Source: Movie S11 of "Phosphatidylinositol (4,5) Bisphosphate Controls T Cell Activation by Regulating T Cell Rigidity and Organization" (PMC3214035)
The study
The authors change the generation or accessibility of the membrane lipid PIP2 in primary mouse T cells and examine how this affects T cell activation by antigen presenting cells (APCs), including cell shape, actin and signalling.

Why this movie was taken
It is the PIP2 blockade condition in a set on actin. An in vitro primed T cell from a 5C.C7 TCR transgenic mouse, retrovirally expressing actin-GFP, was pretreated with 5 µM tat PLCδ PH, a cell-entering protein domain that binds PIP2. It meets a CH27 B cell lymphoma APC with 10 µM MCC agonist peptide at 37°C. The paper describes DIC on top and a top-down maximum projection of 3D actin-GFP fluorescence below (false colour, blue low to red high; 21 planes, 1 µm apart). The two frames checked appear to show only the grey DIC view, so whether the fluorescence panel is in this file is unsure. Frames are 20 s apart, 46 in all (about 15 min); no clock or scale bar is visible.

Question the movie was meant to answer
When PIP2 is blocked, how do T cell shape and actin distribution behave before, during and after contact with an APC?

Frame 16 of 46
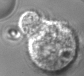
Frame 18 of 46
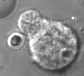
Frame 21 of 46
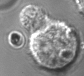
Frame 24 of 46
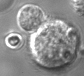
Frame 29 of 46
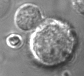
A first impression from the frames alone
The T cell outline enlarges and loses edge contrast while the B cell does not: rounding, or swelling of a compromised cell?. Frames: the T cell is small with a thick one-sided bright rim up to about frame 12. Its rim thins from about frame 13, its contents become evenly granular in frames 20-22, and from frame 24 it is a clearly larger, thin-rimmed sphere. By eye its diameter grows by about a fifth to a quarter, while the B cell stays similar or shrinks slightly and keeps its bright rim. A focus change acting equally on both cells would not obviously do this, although the two cells may sit at different heights. Inference: a flattened T cell could be rounding up, it could be emerging from overlap with the B cell, or it could be swelling as its membrane or ion balance fails. Established knowledge: PIP2 regulates many channels and cortex-membrane adhesion. If this is swelling, the 'rounded but adherent' state would be injury and not synapse relaxation. The smaller outline in the last frames weakens the swelling reading.

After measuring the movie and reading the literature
T cell "swelling" not separable from focus change
One PIP2-blocked T cell looks about a third wider as the movie goes on, but two T cells without the blocker change apparent size just as much when focus shifts, and this one ends no larger than a normal T cell, so the movie cannot show swelling or injury, although part of the change may be real rounding.

The tests that would settle this, a fluorescence volume, a DIC focal series and a viability dye, cannot be run on this DIC-only file, and the nearest substitute came out partly against a pure focus explanation.

In one PIP2-blocked T cell (one movie) the outline does enlarge: 23 px across in frames 10-12 and 31 px in frames 29-32, while the B cell's fitted radius drops 4-6%. The bright rim and dark halo fade in parallel. In DIC these features depend on where the cell lies relative to the focal plane (established knowledge), and only one DIC plane was taken per time point.

Two of two T cells measured without the blocker change apparent size by similar amounts with the same optical signs. In S9 the radius falls from 14 to 11.5 px in 20 s, and later rises from 11.5 to 16 px in 60 s; in S12 it rises from 12 to 15 px in 80 s. Such fast reversal is not volume change. The two cells of a couple need not change equally: in S9 the B cell's fitted radius changes by about 11-22%, with noisy fits, against 43-50% for the T cell. The S11 cell also ends no larger than a control T cell by eye, and the only other blocker-treated cell, S17, does not enlarge after frame 6.

Against this, rim and halo do not fully account for S11. At matched signs, S9 cells measure 16.5-17 px where S11 measures 11.9 px (frames 13-19), and the shortfall from a fit to S9 and S12 shrinks from 4.6 to 1.5 px by frames 38-43. The index is confounded between movies, but a real component is likely. S11's change is also gradual. Rounding fits: the cell is elongated at frame 3, broadly apposed until about 18, and spherical on a narrow contact from 24. Rounding after coupling is known in this system, and the source paper finds uropod retraction unaltered by the blocker.

Injury would need roughly a 2.4-fold volume increase, against about 11% in normal activation. No rupture is seen and treated populations made more IL-2, but injury of this one cell is not formally excluded.

Seen: apparent enlargement, and equal apparent changes without the blocker. Untested: height, volume, viability and any role of PIP2. The supplementary figure showing this experiment (S4K, L) was unavailable. I put focus or height as the larger part at 55%, rounding or emergence at 37%, injury swelling at 5%.

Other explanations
1) Real rounding, or emergence from overlap with the B cell, as the larger part, at near constant volume: about 37%. For: elongated at frame 3, broad contact to about frame 18, narrow contact from 24; width grows more than axial length; the focus-matched residual shrinks over time. Against: visible projected area rises from about 407 to 681 px2, so some volume must have been hidden. 2) Swelling by membrane or ion failure: about 5%. For: even granularity, lost rim, focus-matched residual. Against: 11.5 to 15.4 px as spheres is about 2.4-fold in volume; final size is ordinary; no bleb or rupture seen; 0 of 1 other treated movie does it; treated populations made 29% more IL-2 (Fig. 3B), which speaks against general injury but not injury of this cell. 3) TCR-driven water influx: about 2% as the main cause; known effect is about 11% in volume at 1 h, about 3.5% in diameter; it cannot be excluded underneath. 4) Tracking or display error alone: about 1%; overlays follow the edge in most frames.

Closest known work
Nearest: PMC4523204 (opened in passages), same 5C.C7/CH27 system: T cell length to diameter falls from 1.35 at coupling to 1.2 at 2-5 min, uropod largely gone after the first minute. Same: ordinary rounding after coupling. Differs: no PIP2 blockade, earlier, no enlargement. PMC11845700 (opened in passages): about 11% CD4 T cell volume increase at 1 h; far smaller and slower. PMC10700356: listing only. PMC3214035 (source, opened): shape data, no volume. Left as new: only that one blocked cell appears to round late, unproven. Two searches found no paper on this exact focus effect.

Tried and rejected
Bright-ring fitting jumped to internal rings. Two automatic fits of S8 flipped between about 12 and 15.5 px on a visibly constant cell, so S8 is by eye only. B cell rim width was too noisy. S12 fits at frames 1, 21, 28 enclose halo, and are not relied on; S17 frame 4 missed the edge. My earlier statement that the S9 B cell changes far less was by eye; measured, its fitted radius goes from 20.5-22.5 (frames 5, 9) to 25 (14-16), about +11-22%, with misses at frames 3 and 6, against about +43-50% for the T cell. It is kept only as unequal change. The focus-matched regression went against a pure focus account and lowered my estimate from 80% to 55%.

